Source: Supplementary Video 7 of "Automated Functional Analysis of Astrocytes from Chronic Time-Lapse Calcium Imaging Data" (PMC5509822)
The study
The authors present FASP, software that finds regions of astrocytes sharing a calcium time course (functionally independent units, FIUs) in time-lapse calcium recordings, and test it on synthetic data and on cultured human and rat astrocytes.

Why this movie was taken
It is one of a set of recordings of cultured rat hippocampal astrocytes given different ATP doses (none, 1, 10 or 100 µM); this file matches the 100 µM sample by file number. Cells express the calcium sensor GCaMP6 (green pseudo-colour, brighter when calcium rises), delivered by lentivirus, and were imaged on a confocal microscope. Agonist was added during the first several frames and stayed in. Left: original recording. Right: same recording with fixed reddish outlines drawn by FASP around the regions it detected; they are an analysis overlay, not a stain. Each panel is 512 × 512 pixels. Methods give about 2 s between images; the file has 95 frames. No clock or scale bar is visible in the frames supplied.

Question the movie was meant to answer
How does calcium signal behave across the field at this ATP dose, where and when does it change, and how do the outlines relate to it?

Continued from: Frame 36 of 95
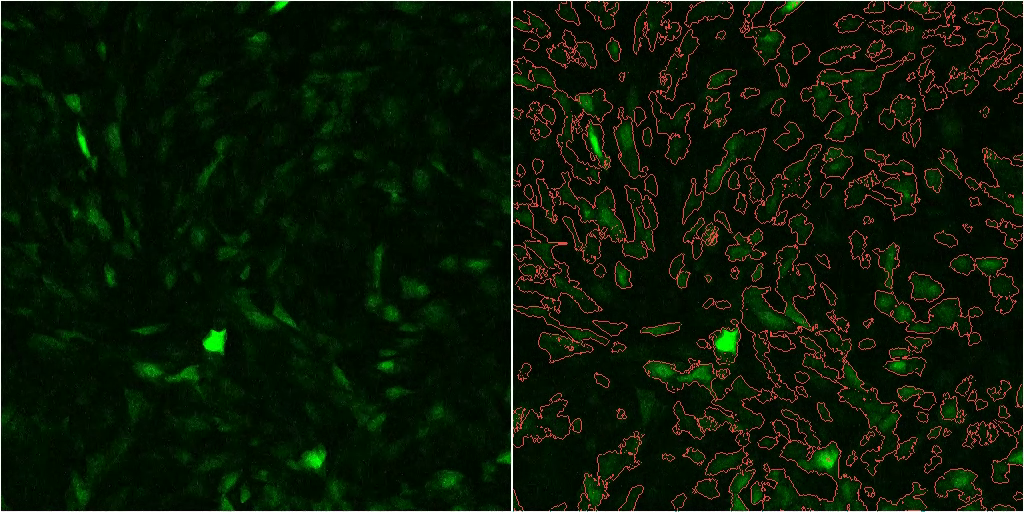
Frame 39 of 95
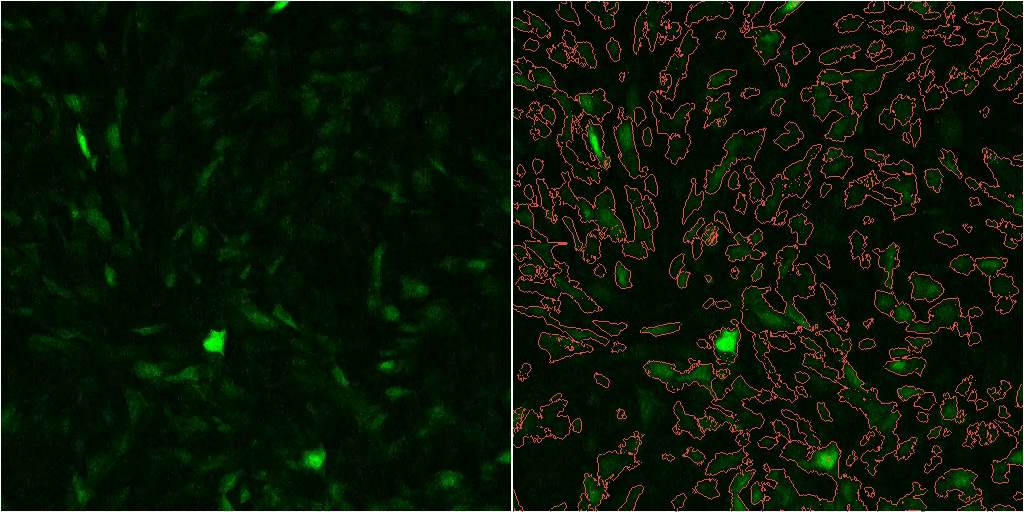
The astrocytes are still clearing calcium, and the compact cell left of the broad central one now seems to have joined them. Its body was uniformly bright three frames ago; by the end of this interval, about 6 s later, its interior is mottled and slightly dimmer. It is probably just leaving sensor or display saturation, so its calcium may have begun to fall earlier. As a late riser it is also late to recover, which fits a delayed response of its own.

The two cells below it now fall together by about a third, while the broad central cell and the cluster right of centre fade more gently. This slow tail suggests SERCA and plasma-membrane pumps working against a small remaining release or entry, although bleaching could add slightly to the loss. Despite ATP reportedly remaining, no new group of cells answers, which would fit receptor desensitisation, ATP breakdown by ectonucleotidases, or stores not yet refilled.

The small spindle cell up and left of the broad central one is the exception: it pulses again at frame 38, about 8 s after its last peak, so its stores refill quickly enough to keep cycling.

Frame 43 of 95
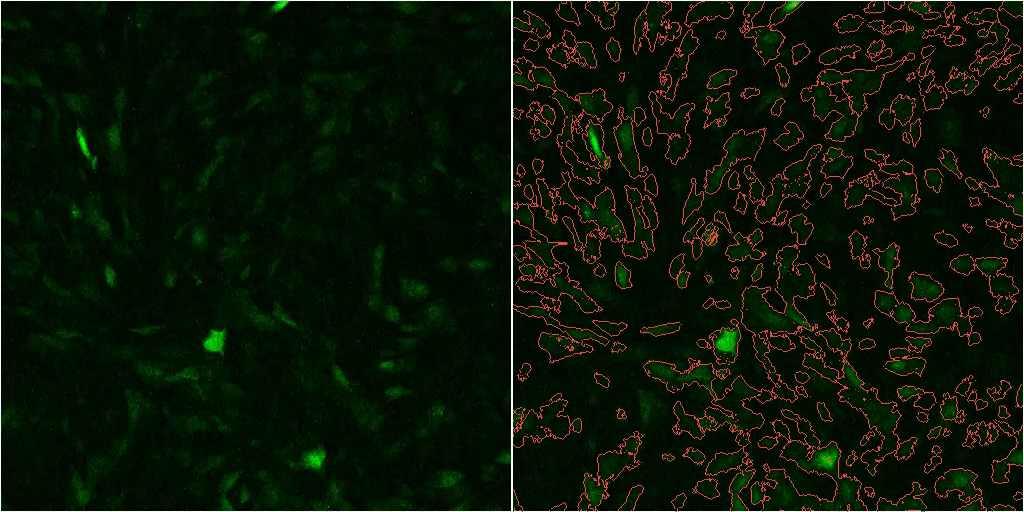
The astrocytes continue the slow tail of recovery: over about 8 s most responders lose more calcium, and the average response is down to about a tenth of its peak. The two cells below the compact one, the broad central cell and the cluster right of centre sink closer to background. The triangular cell without an outline keeps nearly the same glow, so bleaching or focus drift is unlikely to explain the whole decline.

The compact cell dims by about a quarter, so it is now out of saturation and its calcium is visibly falling. The very bright lower cell also loses intensity around its remaining core. Both still lag most of the field: residual IP3-receptor release or store-operated entry probably offsets part of the pumping, although high sensor expression could also keep them bright.

The small spindle cell up and left of the broad central one pulses once more at frame 42 and fades by the next frame. Its peaks at frames 30, 34, 38 and 42 are about 8 s apart, which is regular enough to call an oscillation, probably cycles of IP3-receptor release, inactivation and SERCA reuptake.

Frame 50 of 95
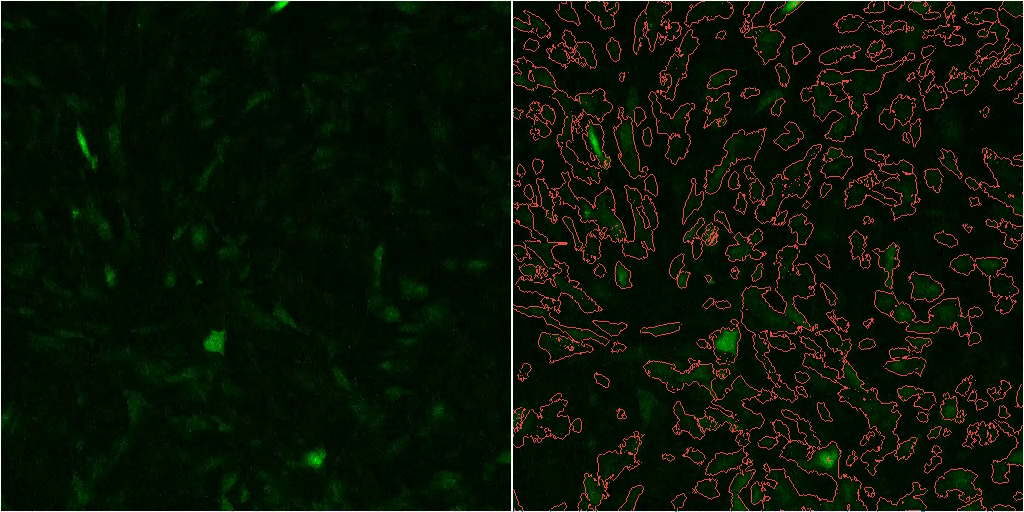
The astrocytes are settling toward rest, and over about 14 s the last strong responders give up calcium. The compact cell left of the broad central one dims steadily across its whole body, so its clearance can be followed directly. The very bright lower cell falls more gently and keeps its core, while the broad central cell and the small cells below the right-hand cluster sink nearly into background. SERCA and plasma-membrane pumps are probably completing recovery, at rates set by each cell's remaining release or entry.

The thin cell above the cluster barely changes, holding above its level before ATP, so it probably keeps a small calcium plateau.

The small spindle cell pulses at frames 46 and 50, keeping its spacing of about 8 s while the field around it goes quiet. The ATP or IP3 that remains is therefore still enough to cycle that cell.

A curved cell toward the top, outside any outline, does the reverse of its neighbours: it was nearly dark at rest, rose modestly with the others, and now edges upward. Slow calcium entry could do this, although drift of that cell into focus would look similar. Many FASP outlines again enclose nearly dark cells.

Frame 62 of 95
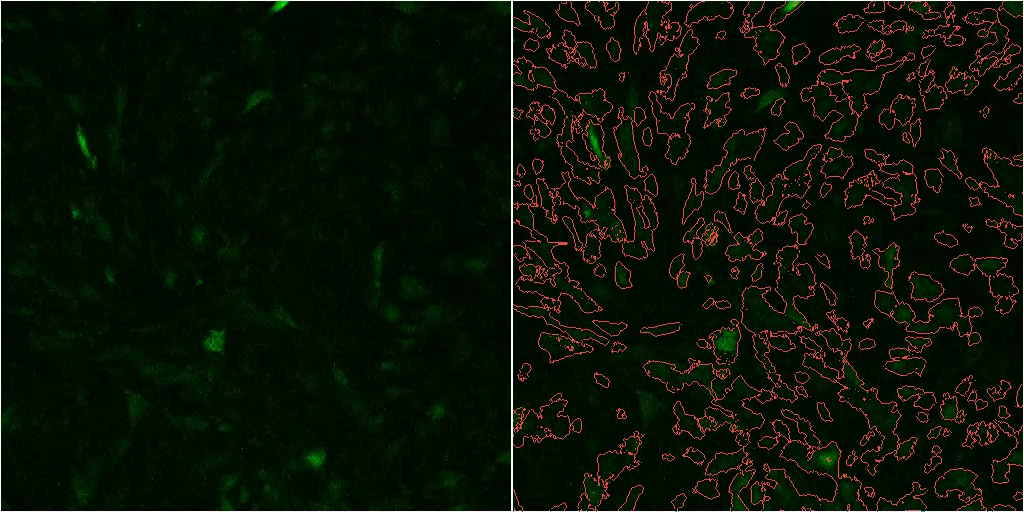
Most astrocytes are near the end of recovery, with no new population response over about 24 s, but one cell is raising its calcium against the trend. The curved, unoutlined cell toward the top climbs steadily until it is clearly brighter than at its first response. Such a slow rise, tens of seconds long, is unlike the earlier fast onsets and would fit sustained entry across the plasma membrane more than a burst of store release; a cell rounding up or moving into focus is not excluded.

The compact cell and the very bright lower cell keep dimming, and a small cell in the left part of the field loses much of its remaining excess, as SERCA and plasma-membrane pumps probably remove it. The round cell beside the spindle cell never responded yet has lost about a quarter of its glow here, so bleaching or focus must account for part of the loss.

The small spindle cell up and left of the broad central one pulses at frames 54 and 58, still about 8 s apart and nearly dark between. Its round neighbour does not follow, so the oscillation is not passing through every adjacent cell.

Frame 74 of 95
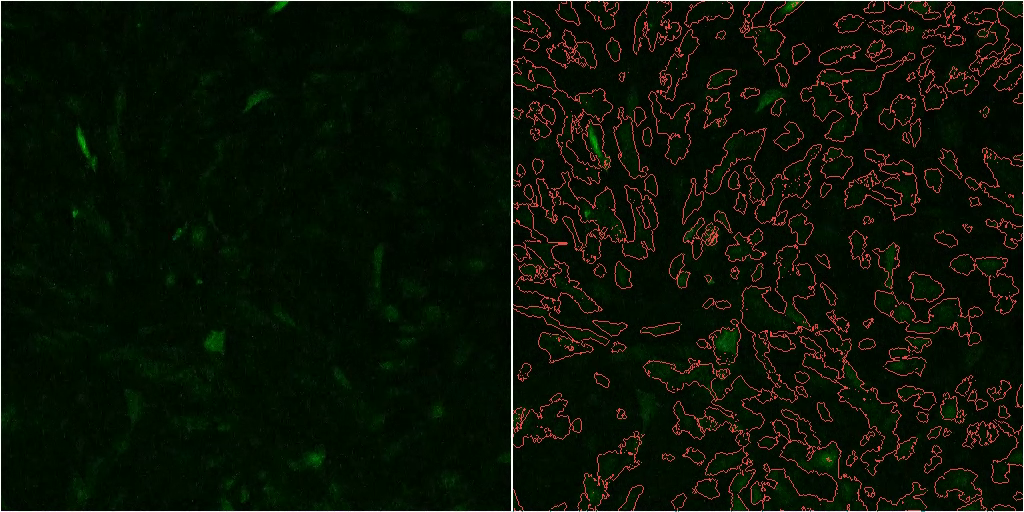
The astrocyte population is almost flat near its late baseline over about 24 s, while two cells remain active in different ways. The spindle cell up and left of the broad central one pulses near the start of the interval, again about 10 s later and once more about 12 s after that, falling almost to darkness in between. Its earlier spacing was about 8 s, so the oscillation is slowing. In simulations of astrocyte spiking, lower IP3 lengthens the intervals and makes them less regular [PMC2917103], so a gradual loss of ATP or receptor drive is a plausible cause, unproven here.

The round cell beside it does not brighten in step. A thin strand on that cell's far side lights faintly with the last two pulses, as it did near some earlier ones, so it may be a process of the same cell or a coupled neighbour.

The curved, unoutlined cell toward the top reaches a plateau and stays there, so its calcium is apparently held up rather than pulsed.

The compact cell and the very bright lower cell lose a modest amount, with clearance nearly finished and bleaching probably contributing.

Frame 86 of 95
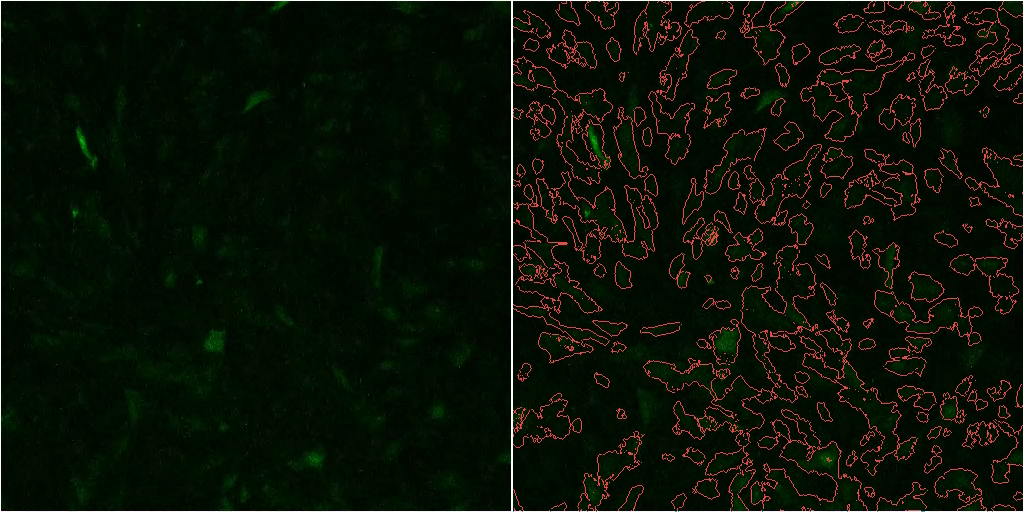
The astrocyte population stays flat near its late baseline over about 24 s. The compact cell and the very bright lower cell are nearly unchanged, so SERCA and plasma-membrane pumps have little excess calcium left to remove, and the ATP reportedly still present triggers no second population response. The curved, unoutlined cell toward the top keeps most of its plateau, well above its level before the response.

The spindle cell up and left of the broad central one fires once more, about 12 s after its last spike, and is dark again about 2 s later, so its slowed rhythm continues. The strand on the far side of the round cell lights with it again, though only as a short segment: it could be a process of the same cell or part of a coupled neighbour. The round cell between them stays steady, so calcium is not simply spreading through every adjacent cell. FASP outlines the spindle and the strand separately, so the software treats them as two units. A process moving in and out of focus could also flash this way, but the repeated rhythm makes cyclic IP3-receptor release more probable.

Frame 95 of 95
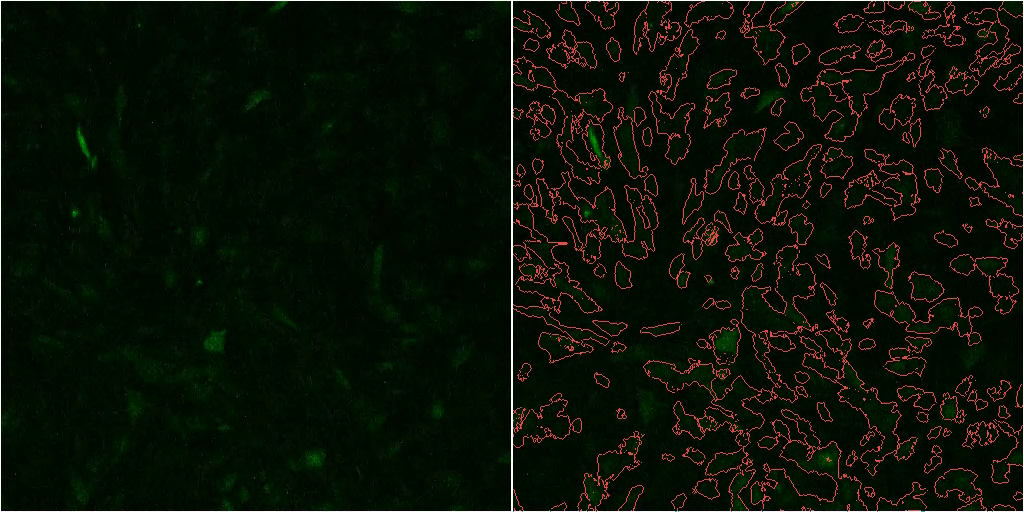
The astrocyte population ends the recording quiet: over the last 18 s or so no second shared response appears, and the compact cell and the formerly very bright lower cell hold a nearly steady residual glow. Release, entry and pumping are probably close to balance again. The curved, unoutlined cell toward the top loses part of its late rise while the triangular cell does not dim, so its calcium may at last be declining, though focus could contribute.

The spindle cell up and left of the broad central one flashes once more, about 2 s into the interval and about 14 s after its previous spike, the longest gap so far. The round cell beside it stays steady. The strand beyond lights one frame after the spindle, and again faintly near the end without a clear spindle spike, so the two are often but not always in step and coupling remains unproven.

Overall, probable bath ATP produced one staggered, field-wide calcium rise followed by cell-specific recovery, without a visible wave. The FASP outlines still enclose mostly dim cells: they record where calcium varied together, while the steadily glowing triangular cell and the slow curved cell lie outside them.

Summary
These astrocytes hold cytosolic calcium low, then raise it within seconds of one another when an agonist, probably 100 µM ATP, reaches them. They rest until about 34 s (frame 18). One cell fires at 36 s, scattered cells at 38 s, and dozens at 40 s. From other work, P2Y receptors probably drive IP3-receptor release from the endoplasmic reticulum; in human astrocytes given ATP, release makes the peak and calcium entry the sustained phase [PMC5601250]. The movie shows only GCaMP6 brightness. The population peaks at 48–50 s, while late cells, including the compact one, climb until 60–70 s. Falling cells outnumber rising ones from about 52 s, presumably through SERCA and plasma-membrane pumps. A typical region loses half its rise within about 12 s of its own peak, and the average response is down to a tenth by about 84 s; a few cells take over a minute. Two exceptions remain active: a spindle cell that oscillates and a curved cell that rises slowly after the others recover. Neighbours often respond at different times, so onset and recovery seem largely set within each cell.

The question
The movie answers this partly. The field is quiet in frames 1–18, recruited unevenly in frames 19–26 and recovering from about frame 27, without a repeat shared response or visible front. Right and lower cells tend to lag upper-left ones by 2–4 s, a small part of the scatter. The outlines mostly contain cells that change, stay fixed over dark cells, exclude the steady triangular cell and may join two cells. They also miss the curved cell, whose slow rise differs from the rest, so they are neither activity markers, cell borders nor a complete list. Companion recordings support a dose effect: no field-wide rise without ATP or at 1 µM, a weaker and later one at 10 µM. With one recording per dose compared here, the exact addition-to-response delay is unsettled. Saturation hides some peaks.

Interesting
First, the compact cell was bright at rest, little changed in frames 21–24, then rose from frame 25 and saturated by frame 32. It may have few receptors or a high IP3 threshold; the elongated cell just below reached half-rise about 4 s earlier, so a neighbour's signal is possible. IP3 uncaging, apyrase and gap-junction blockers would separate these.

Second, the spindle cell flares at frame 25 and then pulses to frame 87, first about 8 s apart, then slowing to 14 s. Cyclic store release with falling IP3 is likely; simulations link lower IP3 to longer intervals [PMC2917103]. The 2 s sampling and video compression may sharpen the early regularity, but do not explain the later slowing. Its identity is unmarked, and astrocyte cultures can contain microglia [PMC3419615]. Faster imaging with a calcium-insensitive marker, cell-type staining and ATP washout would test it.

Third, the curved unoutlined cell climbs from about frame 43 to a plateau near frames 67–73, above its first response. Sustained entry is possible, movement into focus also. Removing external calcium, with a structural marker, would decide.

Fourth, nearly all outlined regions end dimmer than before the response. Two cells that never responded lose about half their glow, and some bright cells dim without ATP, so bleaching or focus loss is likelier than calcium below rest. A ratiometric sensor would decide.

